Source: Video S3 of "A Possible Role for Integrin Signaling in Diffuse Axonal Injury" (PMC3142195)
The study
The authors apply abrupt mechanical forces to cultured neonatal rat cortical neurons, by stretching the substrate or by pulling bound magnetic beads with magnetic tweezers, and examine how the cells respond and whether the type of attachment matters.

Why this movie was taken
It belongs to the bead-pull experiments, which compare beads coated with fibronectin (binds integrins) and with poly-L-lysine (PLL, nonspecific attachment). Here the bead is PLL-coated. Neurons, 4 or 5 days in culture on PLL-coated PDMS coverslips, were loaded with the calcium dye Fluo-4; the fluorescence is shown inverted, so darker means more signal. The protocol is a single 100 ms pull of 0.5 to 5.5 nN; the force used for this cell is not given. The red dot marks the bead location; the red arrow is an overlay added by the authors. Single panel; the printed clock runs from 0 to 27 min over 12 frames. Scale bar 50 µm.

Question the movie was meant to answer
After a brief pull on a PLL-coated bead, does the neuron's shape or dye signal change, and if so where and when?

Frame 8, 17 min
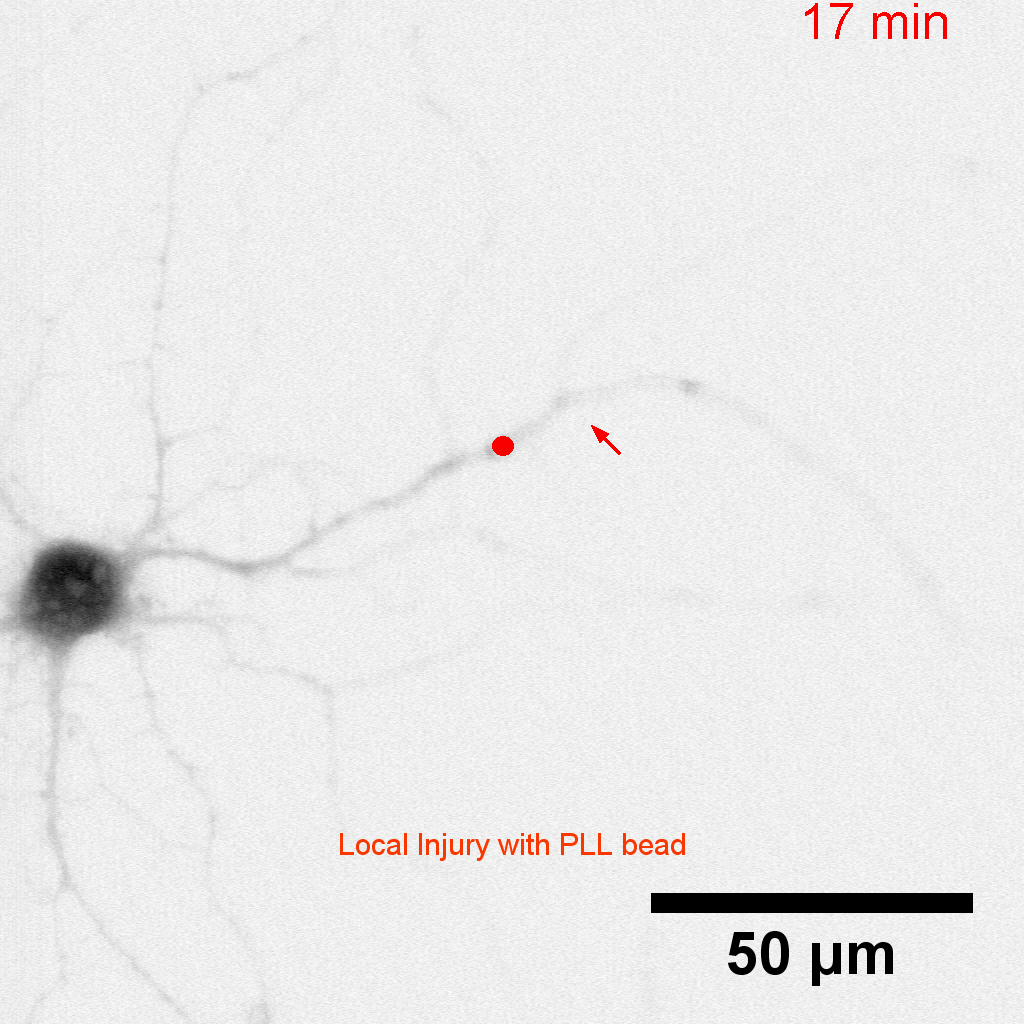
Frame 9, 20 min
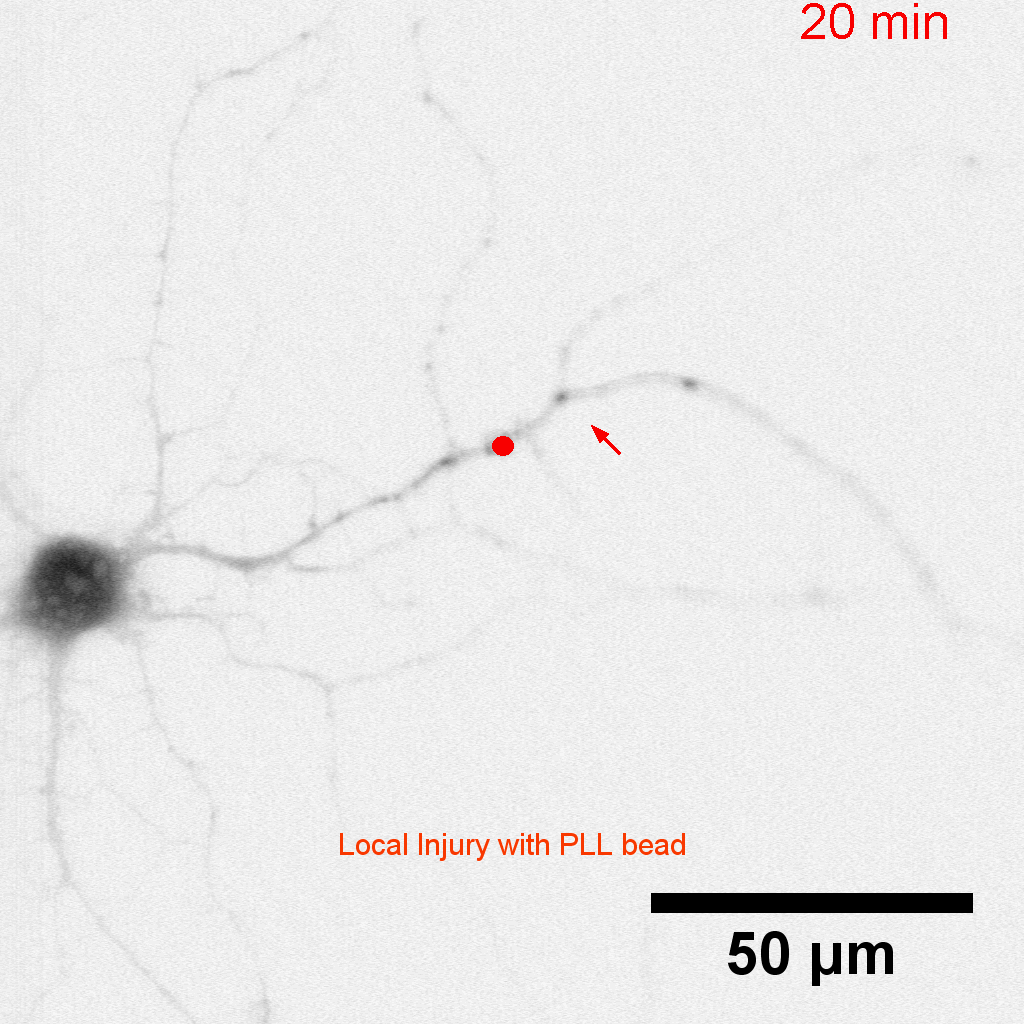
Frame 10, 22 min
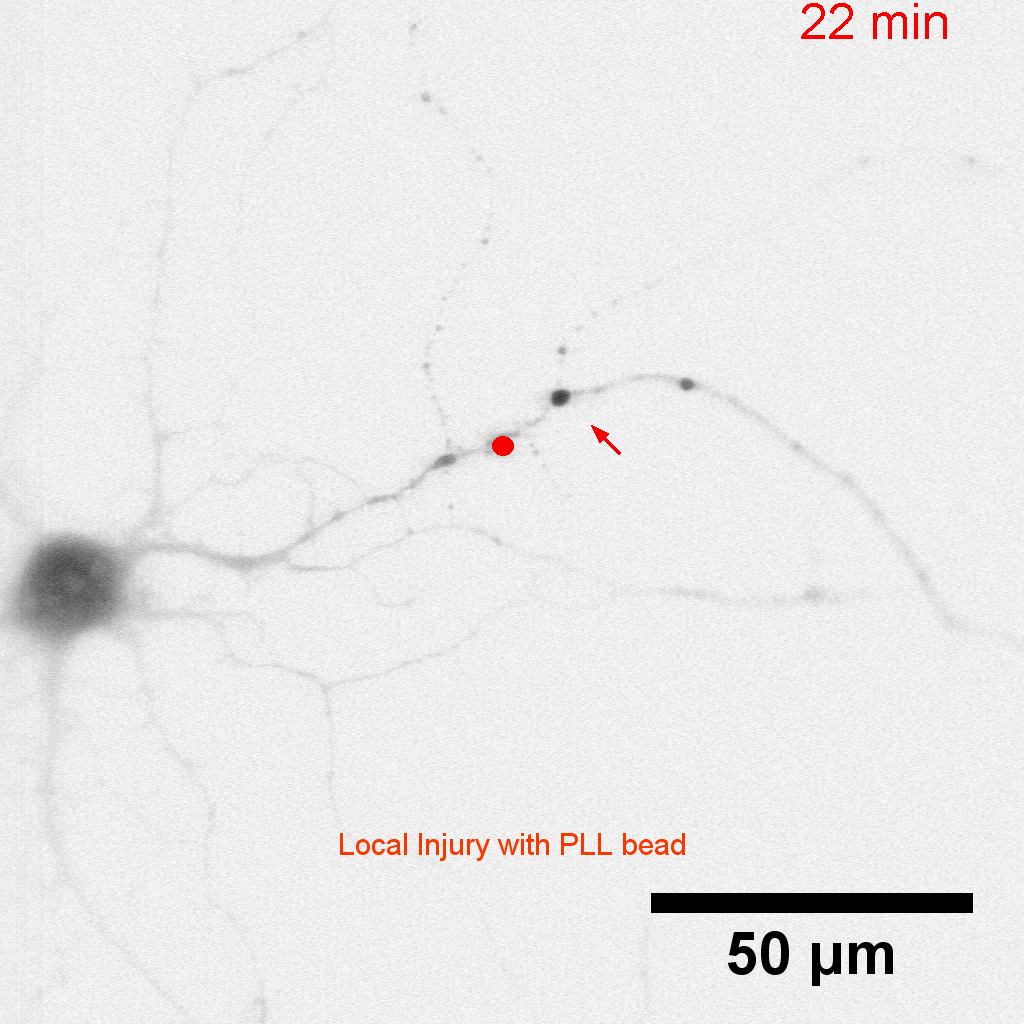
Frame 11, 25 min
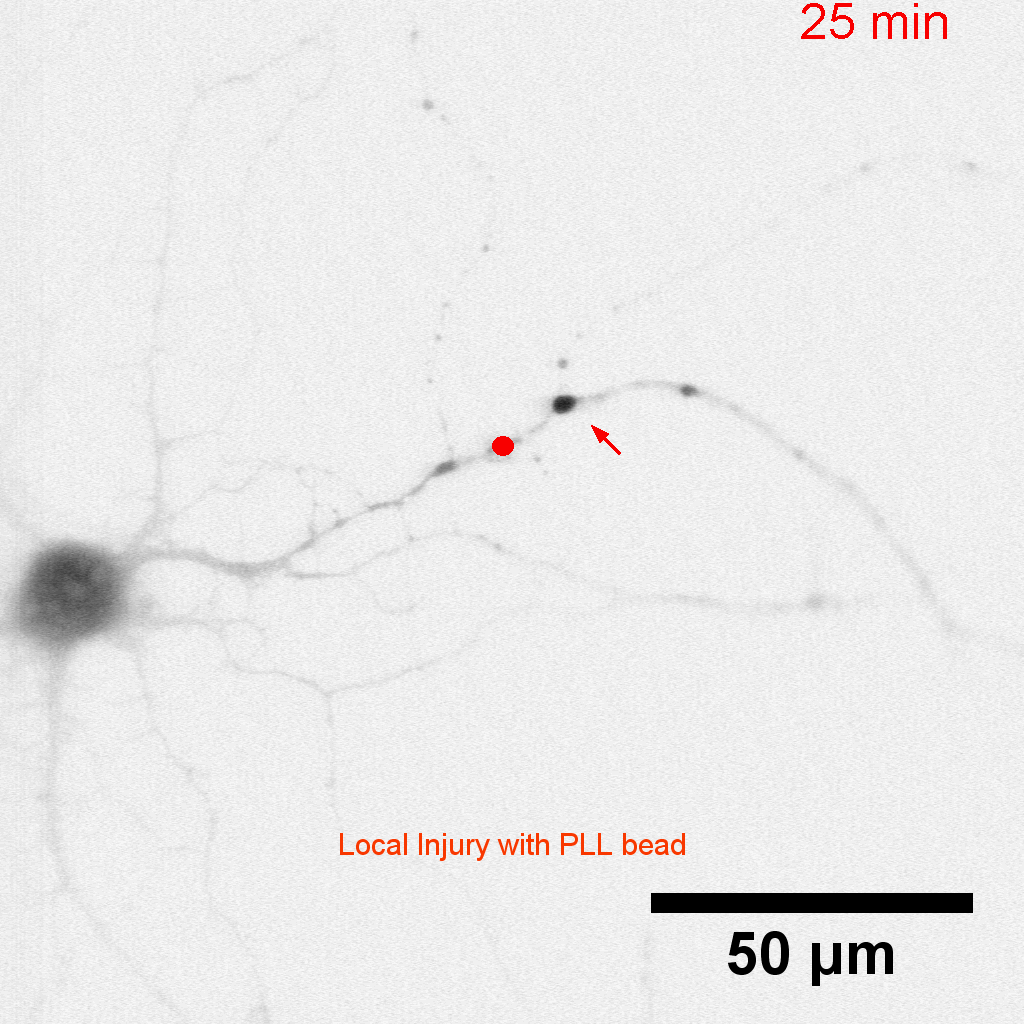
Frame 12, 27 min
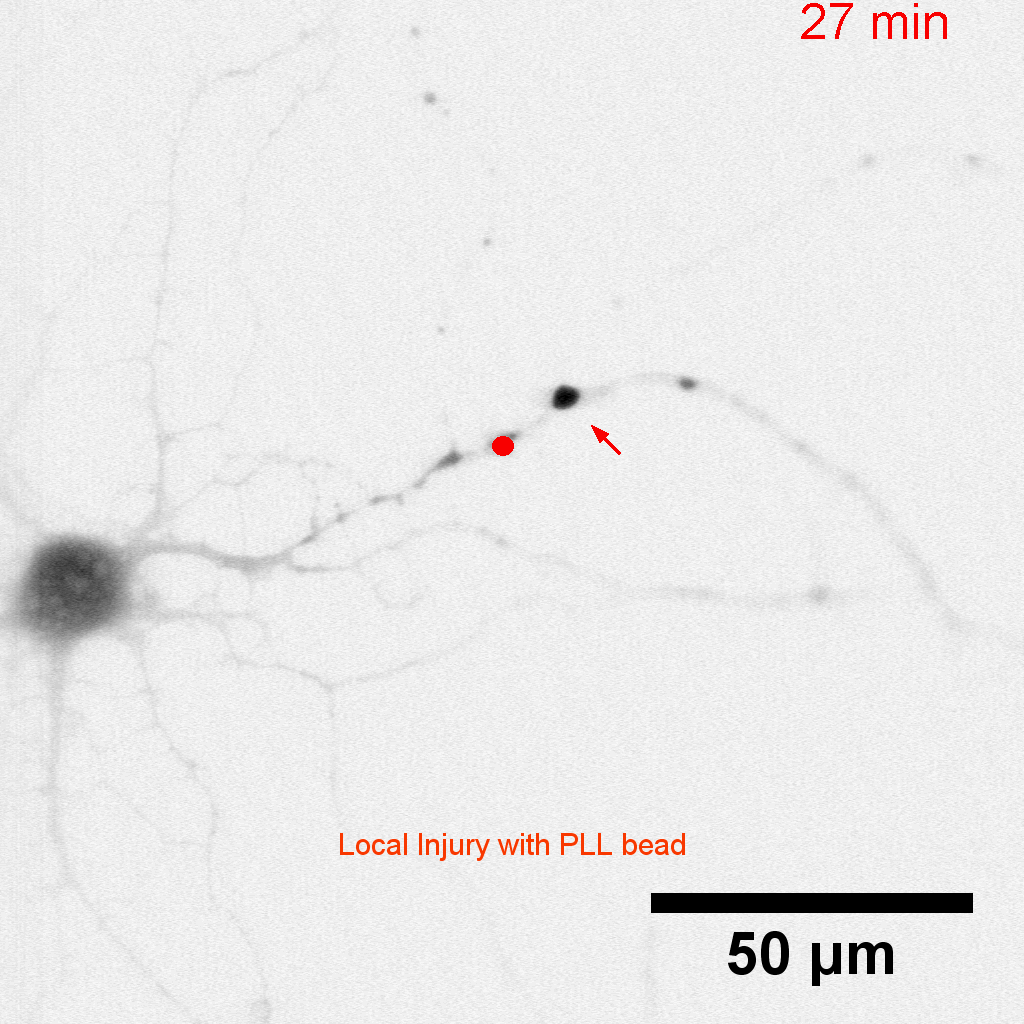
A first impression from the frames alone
The largest swelling forms at a neighbouring branch point, not at the bead. The frames show the node past the bead growing from about 2 to 4 µm and becoming the darkest structure, while the neurite at the bead stays continuous. A branch point could be a mechanical stress concentrator, a site where microtubule tracks end or a place where cargo collects. A pull through a nonspecific attachment may thus cause failure away from the load point. The cause is inference, and the red dot hides part of the bead site.

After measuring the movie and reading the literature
Biggest swelling sits beside, not at, the bead
In the one cell filmed, after a brief tug on a bead stuck to a nerve-cell branch, the largest bulge grew about 12 micrometres away at a fork, but the paper's own figure suggests that the tugged spot also swelled, under the movie's red marker.

Tests the claim needs that could not be run: swelling position against fork position over many PLL pulls (only 1 cell is available), neurite displacement during the pull, microtubule labelling, and a volume dye beside Fluo-4. The fork preference and every cause are therefore untested.

What is seen, in 1 of 1 PLL-bead cell: the largest swelling is at a node 12 µm beyond the red dot. The node carries a side branch, shows no swelling in frames 1-5, and grows from about 2 to about 3.6 µm over frames 9-12 while peak signal goes from 96 to 237. From frame 10 it is darker than the cell body. Refocusing between frames 8 and 9 helps the first step but not the later ones, because a varicosity 20 µm further on stays flat while the node doubles.

'Not at the bead' does not hold up. The red dot hides that spot in the movie, but Fig. 3K shows the same cell without it from 5 m on. An elongated swelling lies at the bead position, separate from the node, in 5 of 5 panels. At 5 m, when the node is only slightly thickened, the bead site is already conspicuous. It may include the bead's optical shadow, and it never reaches the node's final darkness. The two published bead markers also differ by about 3 µm.

Is the fork special? One cell cannot tell. Two of three clear swellings sit at forks, about a 12% chance result (hand estimate); but the other fork swelling pre-exists, so only one of three is new at a fork. In the FN-bead movie, which repeats frames, a junction swells modestly but the largest blob was present from the start. The plainest account is injury beading in a local zone. I considered that the node grows because its side branch breaks up. The timing fits, but the branch's lost signal is far too small, and the junction at -9 µm, whose branch also breaks up, stays flat.

The paper displays the finding: arrows in Fig. 3K and the movie point at this node, and the caption calls it injury near the bead. In the passages read it does not note the fork or the offset. The figure clock (10-25 m) and movie clock (20-27 min) disagree for matching images, so no onset time should be quoted. Searches found no report that pull-induced swellings prefer forks, which is weak evidence of absence.

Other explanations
(1) The branch point as a specific weak site (stress concentration, microtubule ends or cargo trap): about 15%. For: swellings at 2 junctions here (-9 and +12 µm), and small ones at 1 junction in S2 and 1 in Fig. S5. Against: the +32 µm swelling has no visible branch; some other junctions on this cell do not visibly enlarge (by eye, not counted); the -9 and +32 µm spots pre-exist at frame 1 (peaks 37 and 36), so only 1 of 3 is a new swelling at a fork. With about four junctions in a 55 µm window and ±1.5 µm tolerance (about 22% of length), two or more of three at junctions is expected by chance about 12% of the time (hand calculation, not run). (2) Wrong marker position: about 5% as the whole explanation. The blue dot in Fig. 3K maps about 3 µm nearer the node (about 9 µm from it) than the red dot; both are proximal to the node. (3) The grey bead-site spot is partly the bead's optical shadow or dye on it: possible, as at 5 m it looks ring-like and near bead size. It would restore the first reader's contrast. (4) Focus or saturation alone: under 5%.

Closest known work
NEAREST: PMC3142195 (opened; source): same cell, same arrowed swelling, called local. Left as new: only that it sits at a branch junction and that the bead site also swells, in one cell. PMC9494812 (passages read): axonal swellings form after injury with and without local calcium rise (54% with raised calcium throughout); no branch-point passage returned. PMC8785443 (passages read): mechanically induced varicosities in cultured neurons; nothing about axon branch points. PMC7508847 (passages read): after axon injury the calcium signal is concentrated in spheroids, not in the axon between them, like the bright node here; no branch-point preference returned. PMC7886671 (searched within for branch, collateral, bifurcat; no match). PMC6588497 (abstract only): bifurcations affect the fate of injured spinal axons, a different question. None of those found reports branch-point preference of pull-induced swellings; searches covered titles and abstracts only.

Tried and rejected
Focus change as the cause: rejected, as the +32 µm varicosity stays flat while the node doubles. Repeated frames in the main movie: none. Saturation: frame 12 only. Pre-existing node varicosity: absent in frames 1-5, unlike the -9 and +32 µm spots. Simple absorption of the side branch: about 8 of 60 thousand units. Branch break-up as sufficient cause: the -9 µm junction stays flat. The automatic path trace left the neurite at its ends and on the far left; only about -20 to +50 µm was used.

